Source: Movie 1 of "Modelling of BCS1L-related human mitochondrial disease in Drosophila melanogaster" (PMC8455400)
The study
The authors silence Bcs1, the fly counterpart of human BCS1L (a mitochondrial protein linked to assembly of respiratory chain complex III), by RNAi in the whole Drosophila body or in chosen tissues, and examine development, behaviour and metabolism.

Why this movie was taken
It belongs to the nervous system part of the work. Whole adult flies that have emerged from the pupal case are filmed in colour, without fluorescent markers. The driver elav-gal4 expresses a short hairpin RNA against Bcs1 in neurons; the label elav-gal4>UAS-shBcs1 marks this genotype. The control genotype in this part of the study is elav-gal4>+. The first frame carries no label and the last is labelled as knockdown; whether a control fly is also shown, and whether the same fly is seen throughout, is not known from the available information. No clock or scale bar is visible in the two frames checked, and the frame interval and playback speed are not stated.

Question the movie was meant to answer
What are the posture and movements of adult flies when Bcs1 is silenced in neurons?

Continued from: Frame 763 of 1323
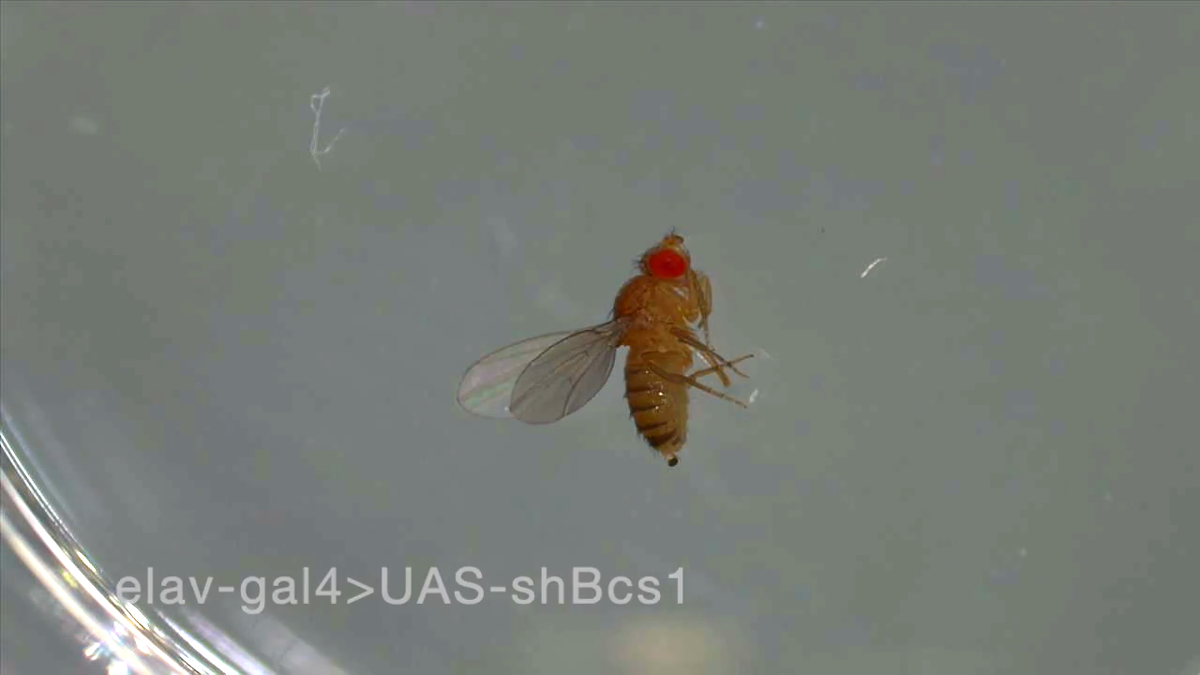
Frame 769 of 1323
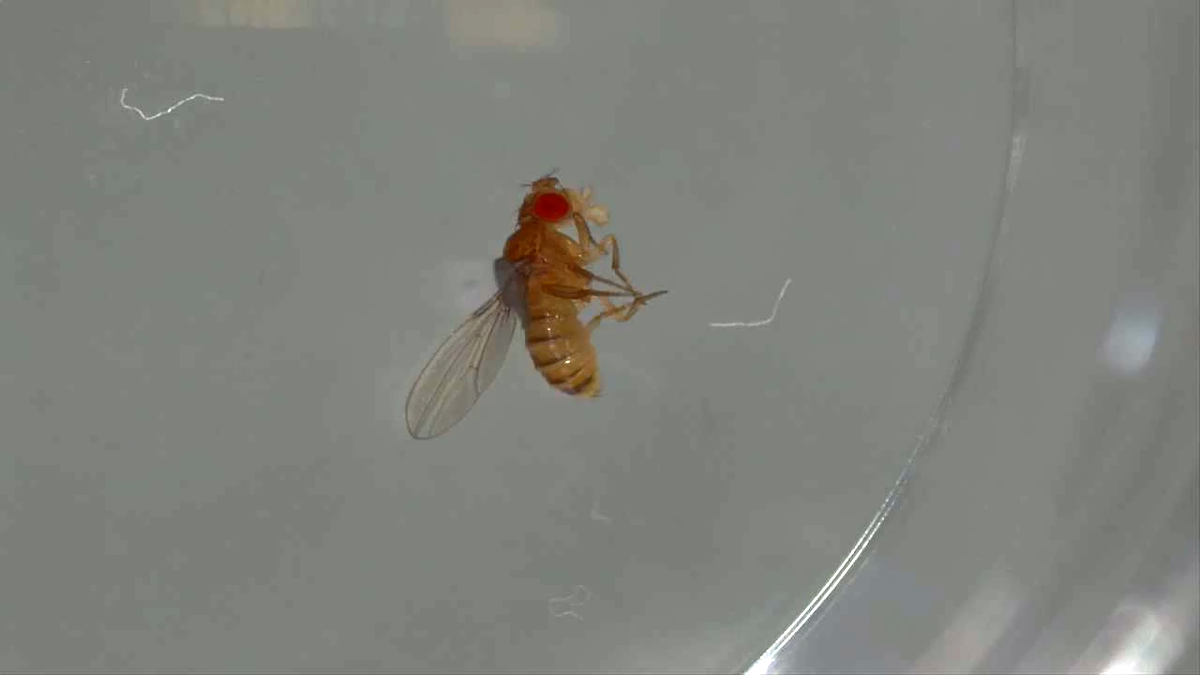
The first knockdown recording ends, after one more wing twitch, with that fly still on its side: throughout it moved a foreleg tip and a wing but never showed the multi-leg effort that turned the control over. If handling matches, this fits impaired righting, though it does not prove permanent inability.

The film then cuts to an unlabelled recording, so the new posture is not a movement by the previous fly. This is probably another knockdown, or the same fly filmed again. It too lies on its side, legs bunched out from the underside without visible footing, and the clearly visible wing trails obliquely behind the thorax. Its proboscis is extended: a pale base carries the finger-like maxillary palps and ends in a swollen lobe, the labellum. The first fly showed no such extension. Separate motor neurons protract and retract the proboscis, and silencing the main retractor neuron leaves it incompletely withdrawn [PMC7316511], so either active extension or weak retraction is possible.

A second fly off its feet would make the posture less likely to be a one-off, but placement or anaesthesia could produce it too. This clip is too short to judge movement.

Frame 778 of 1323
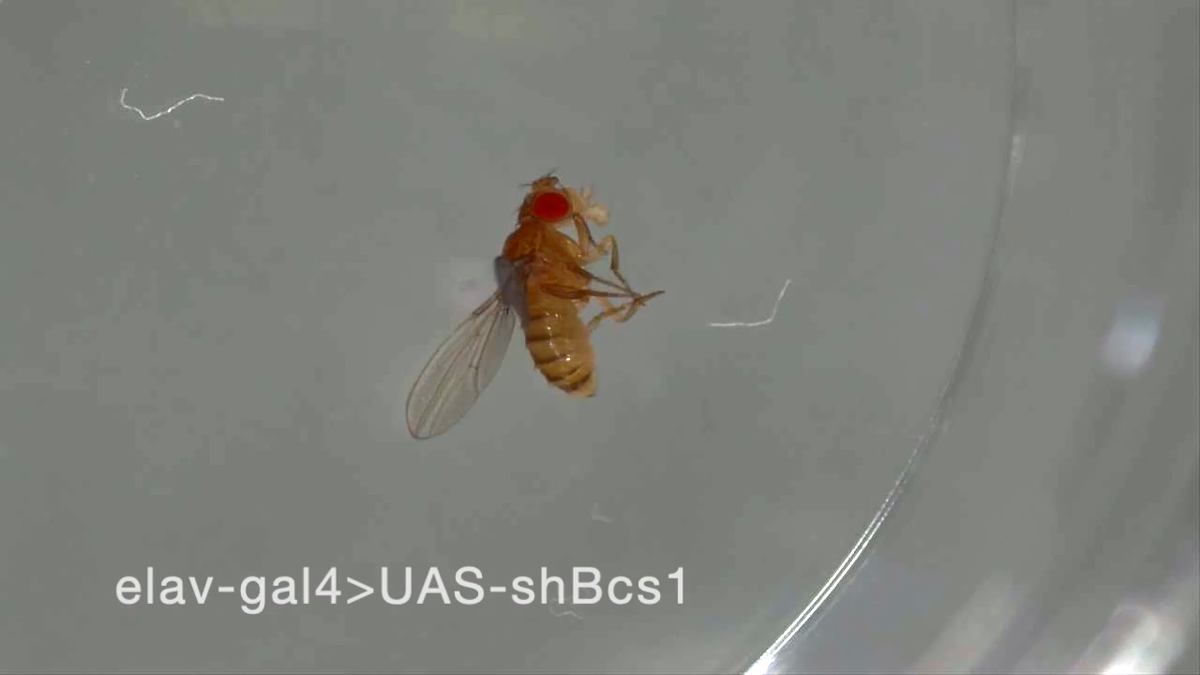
The label now confirms that this fly also carries the neuronal knockdown, elav-gal4>UAS-shBcs1, as the last note suspected, though it could still be the earlier animal filmed again. Its motor system shows at most a very small movement: the abdomen tip shifts slightly toward the wing side and the foremost leg tip draws in a little, while the wing and the dish stay put. If real, this could be a weak contraction of abdominal wall muscles, driven by motor neurons of the ventral nerve cord, with the leg shifting alongside. It is close to the limit of what these frames can show.

The legs remain bunched and unplanted, with no kick or roll. The proboscis stays extended and keeps its place, its tip drooping toward the forelegs. Nine frames are too few to judge righting.

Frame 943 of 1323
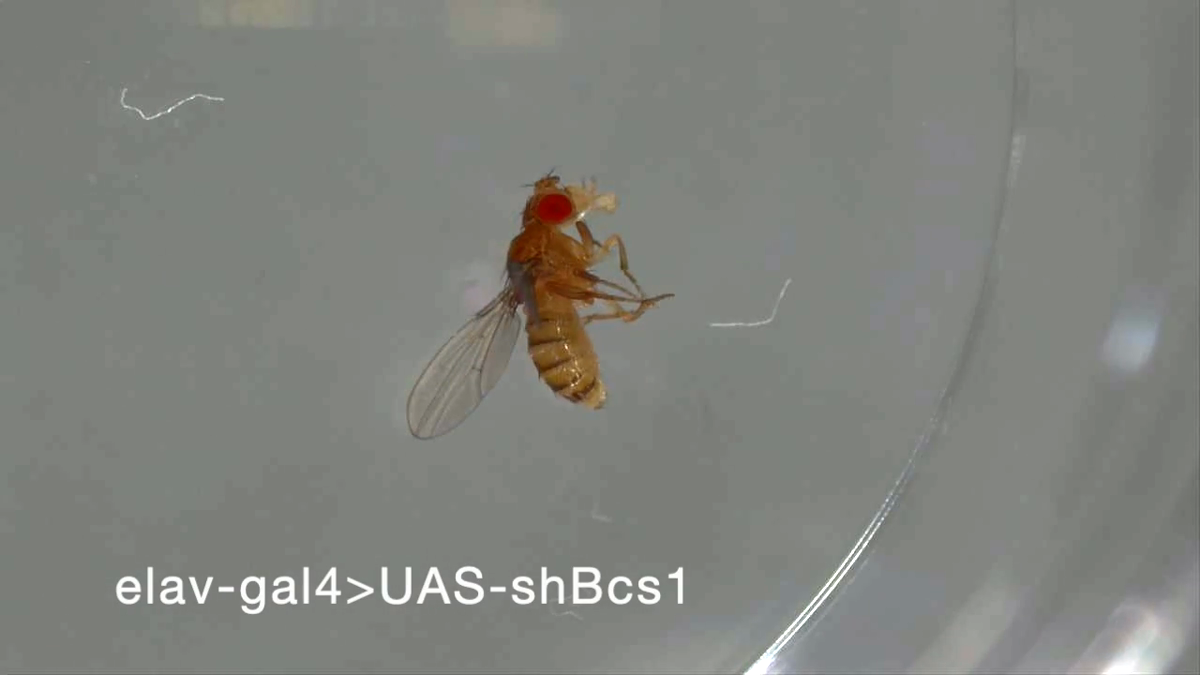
The knockdown fly's nervous system produces an abrupt jerk of the whole trunk, but it does not lift the fly off its side. After small abdominal shifts, head, thorax and abdomen jump together in a single step, the head by about 3% of body length, while the dish stays sharp; the dark membrane at the wing base shifts too. Immediately afterwards a foreleg flicks outward and returns within about 15 frames, and the trunk settles back slowly over the next 60 or so. A fast onset with slow recovery suggests a brief contraction of thoracic muscles followed by elastic recoil.

The abdomen tip also swings away from the wing, draws partly back and repeats this, ending slightly farther toward the leg side, so ventral nerve cord motor neurons are probably still driving body wall muscles. The extended proboscis rises from a drooping angle to point more directly forward, and the other legs change angle a little without finding footing.

Complete paralysis is therefore excluded here. What is missing is sustained, coordinated leg drive, as expected if energy-limited neurons cannot maintain it, but partial anaesthesia could look similar.

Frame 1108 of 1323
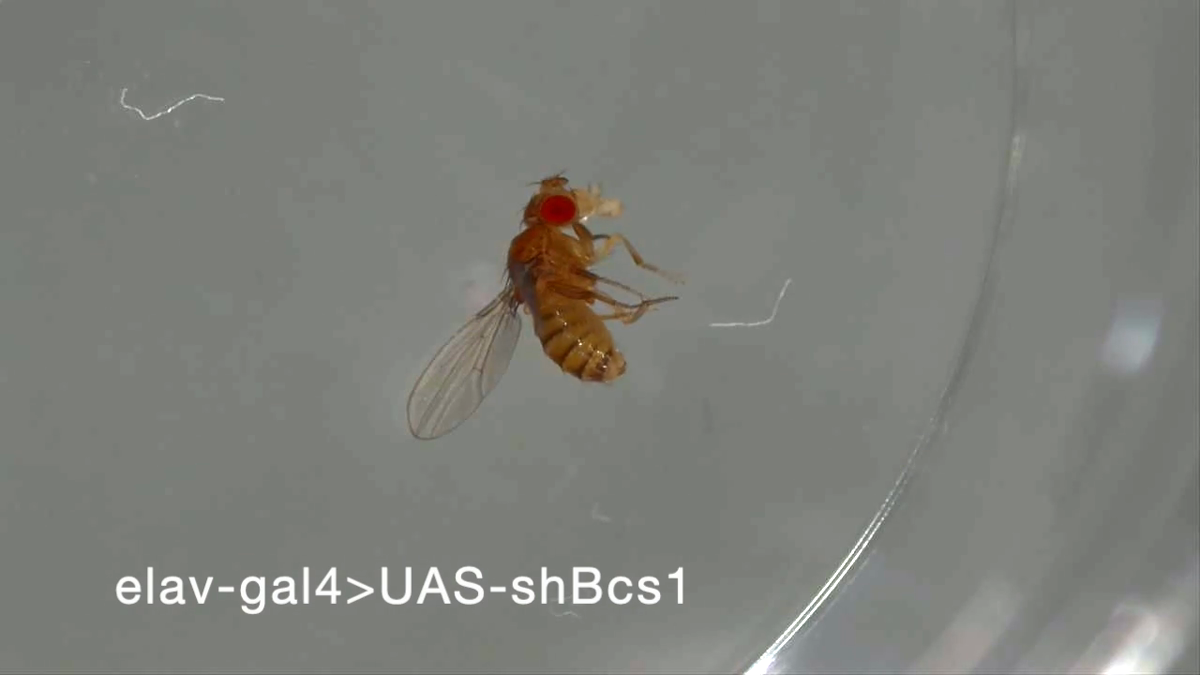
The knockdown fly's motor system produces its most sustained output so far, yet the fly stays on its side. Little changes at first apart from a brief twitch at the wing base. Then the foreleg that flicked out earlier extends away from the body and this time stays out, its tip smeared at some moments and sharp at others, as if trembling or making repeated small strokes. Soon afterwards the abdomen curls steadily toward the legs and looks shorter, its bands crowding together.

Motor neurons in the thoracic ganglia are probably driving the foreleg, while abdominal ones contract the ventral body wall. A curl this clear makes shifting haemolymph or breathing alone a poorer explanation for the abdominal movements noted earlier.

The middle and hind legs barely join in, and the thorax does not roll. The failure therefore looks less like absent output than like effort not shared across legs. Neurons short of ATP might cause this, but partial anaesthesia remains possible.

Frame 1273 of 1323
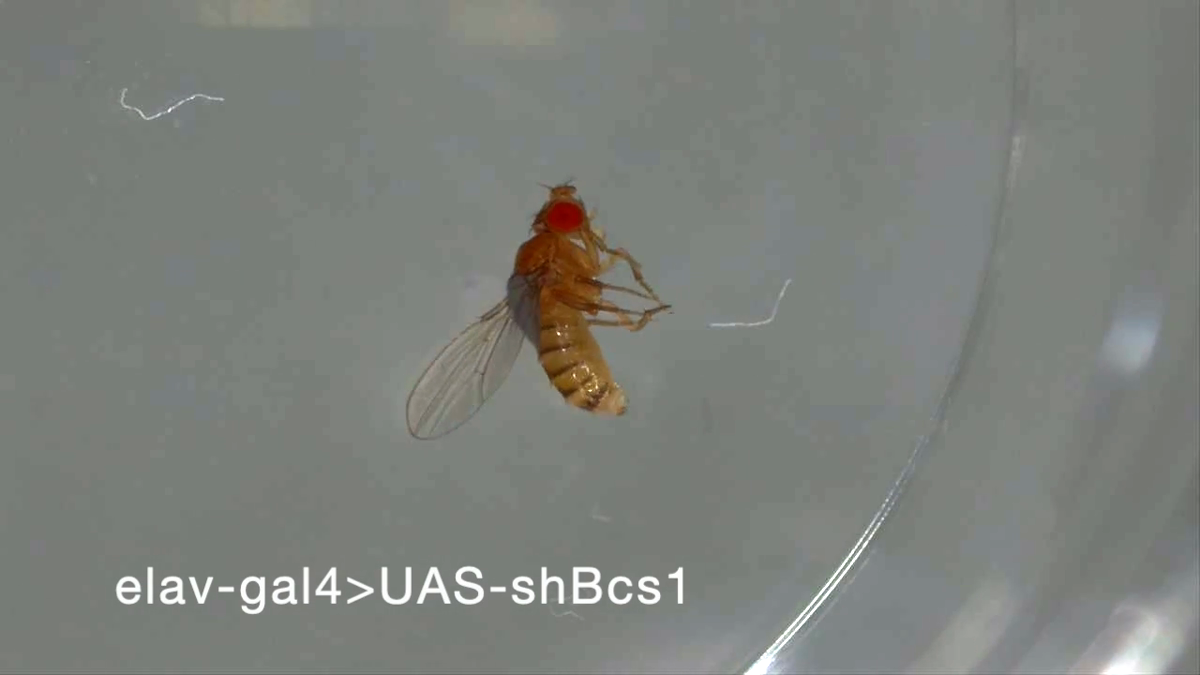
The knockdown fly's nervous system drives abdomen, both forelegs and mouthparts in its largest movements, yet still does not turn the body over. The abdominal curl deepens briefly, then the abdomen swings straight and toward the wing within about 15 frames, its tip travelling nearly a quarter of a body length, curls again, and finally lengthens slowly. So large a reversal shows alternating contraction and release rather than a fixed posture.

During the second curl the head moves forward by about 4% of body length and the extended proboscis folds away over roughly 30 frames. Retraction has its own motor neurons and muscles [PMC7316511], so brain output to them is probably available, although the tilt of the head also helps hide it. The extended foreleg keeps trembling, lowers step by step, and then the other foreleg sweeps past the mouth before both come to rest, one folded beneath the head.

The middle and hind legs shift only slightly and the trunk does not roll over. That favours a failure of whole-body recruitment over paralysis. Energy-limited neurons could explain it, but gradual recovery from anaesthesia would also fit this growing activity.

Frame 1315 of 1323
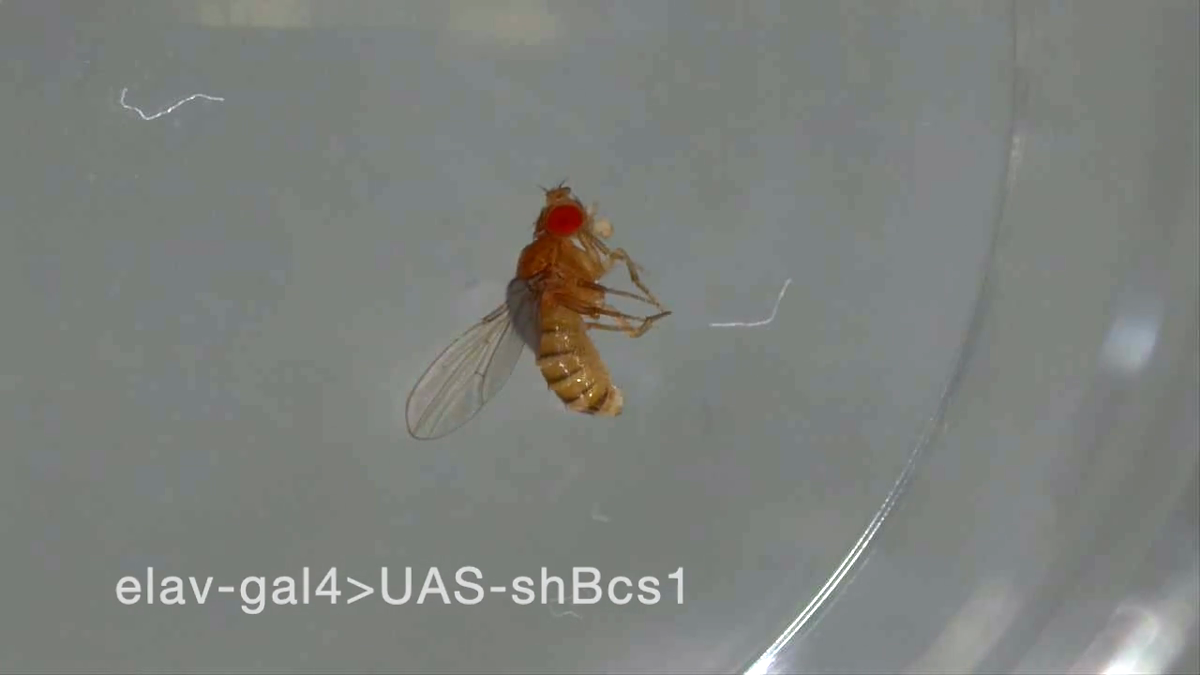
The knockdown fly's nervous system pushes the proboscis out again but still does not recruit the legs to turn the body over. Its rounded tip, almost hidden at the start, shows past the folded foreleg within the first few frames, keeps emerging, and is plain in front of the head by midway. The same organ has now been out, withdrawn and out again, probably under brain motor neuron control, though the head is still tilting slowly and may help reveal it. This second extension is shorter than the first, with mainly the tip clear of the head.

The abdomen tip shifts only slightly, the wing stays put, and the bunched legs hold their angles, so the foreleg effort seen earlier was a passing bout rather than the start of righting.

As the label fades, this recording is ending with the fly on its side after more than 500 frames. Movement persists in separate body parts without becoming posture or locomotion, which fits impaired neuronal control; the movie cannot show that ATP shortage causes it, or exclude anaesthesia.

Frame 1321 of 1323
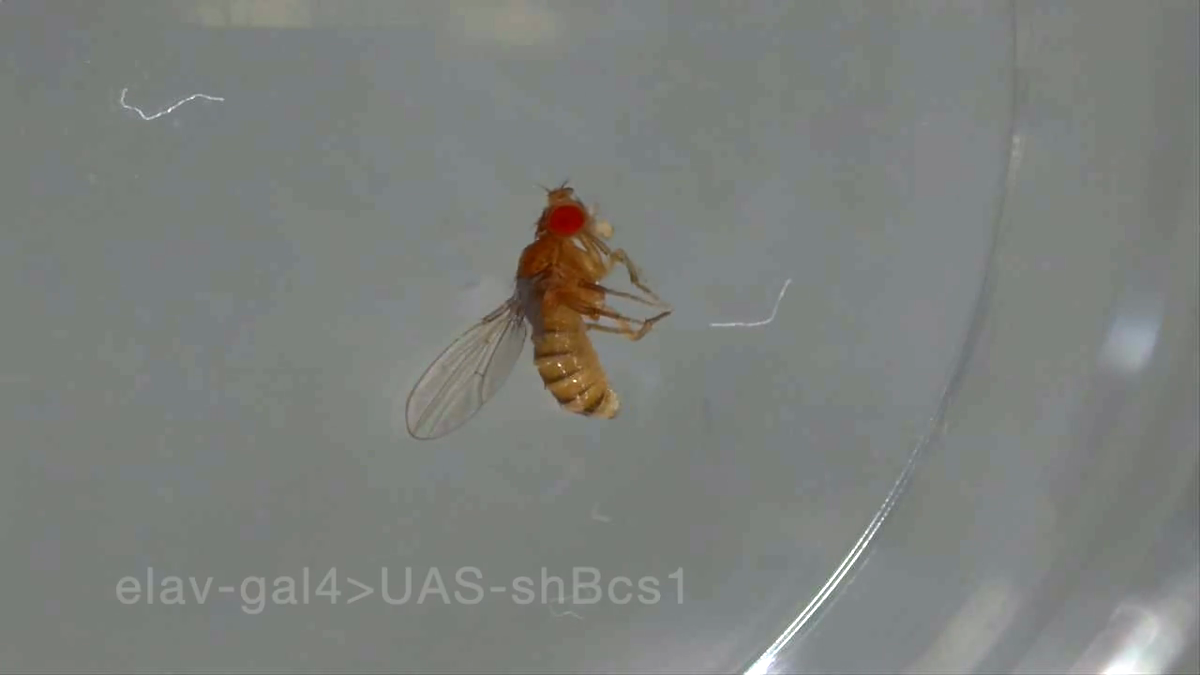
The knockdown fly ends the film still on its side, with one last abrupt twitch at the wing base and no bout of leg effort. In a single step the dark, folded-looking membrane between wing and abdomen, probably the other wing seen nearly end-on, shrinks and the base of the visible blade comes clear of the body, while the wing tip stays put and the head and abdomen tip shift only slightly. The same part moved this way earlier in the recording, so a brief contraction of hinge muscles or of the thorax is the likelier reading. The proboscis stays out and the bunched legs hold their angles.

The comparison therefore stands: the control righted and left, whereas neither knockdown recording shows righting or walking despite local movements. Neuronal Bcs1 loss plausibly leaves motor circuits able to produce separate actions but not whole-body drive. Respiration was not measured here, and anaesthesia or handling differences remain possible.

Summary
An adult fly stands and walks when thoracic nerve cord circuits, informed by leg sensors, drive leg muscles together. Neurons pay for this with ATP, much of it mitochondrial; Bcs1 is linked to complex III assembly, so silencing it in neurons should limit that supply. With no clock, times are frame numbers, and the control's images are held over several frames, so counts are not comparable between clips.

The control (elav-gal4>+) begins overturned, swings its abdomen (about 34–88), rests, moves its whole body from about 145, then rights itself and leaves by about 240. The first knockdown recording (256–766) shows a fly on its side with wings out. One foreleg tip swings in and out about every 27 frames throughout, and from 508 the nearer wing jerks repeatedly toward the abdomen and creeps back. The second (769–1321) shows a more active fly, possibly another animal, with its proboscis extended. Its trunk jerks and a foreleg flicks (868–892), the foreleg extends (from 1051), the abdomen curls, swings straight and curls again (1070–1204), and the proboscis withdraws (1159–1192) and returns (from 1276). Neither recording shows righting or walking. Motor output persists in separate parts but never becomes sustained whole-body drive.

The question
With Bcs1 silenced in neurons, the flies lie on their sides with wings away from the back and legs unplanted. They move forelegs, wing, abdomen and proboscis, and once jerk the trunk, but do not stand, right themselves or walk.

The movie answers clearly for posture and movement in these recordings, against a control that rights itself and leaves. It answers only partly for the effect of Bcs1 loss: there is one control, at most two knockdown flies, and no information on age, anaesthesia, handling or playback speed. Complete paralysis is excluded in both recordings. ATP shortage as the cause is not tested; in other work, pan-neuronal knockdown of a complex IV subunit also impairs fly locomotion severely [PMC7394922].

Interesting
First, the second fly's proboscis is out until about 1160, withdrawn by 1192 and out again from 1276, while the first fly's is not seen extended. It may be actively extended, or retraction may be weak: silencing the main retractor motor neuron leaves it incompletely withdrawn [PMC7316511]. Its identity is clear from the palps and labellum; the cause is not. Close-up filming, sugar and water tests, and proboscis muscle recordings would help.

Second, forelegs and abdomen move while middle and hind legs barely join in, in both recordings. Circuits may differ in energy demand, or recruitment between segments may fail. Confidence is good for the pattern, low for the cause. Leg tracking after full recovery from anaesthesia, nerve cord ATP and calcium imaging, and motor-neuron-only knockdown could separate these.

Third, wing and trunk twitches start fast and relax slowly (508–766, and at 868), and one foreleg tip keeps a slow regular rhythm. This could mean isolated motor bursts followed by elastic recoil, as in a seizing or failing circuit, or ordinary twitching under anaesthesia. Confidence is high for the pattern, low for a neural cause. Controls held on their sides, hinge and leg muscle recordings at known frame rate, and Bcs1 rescue would test it.

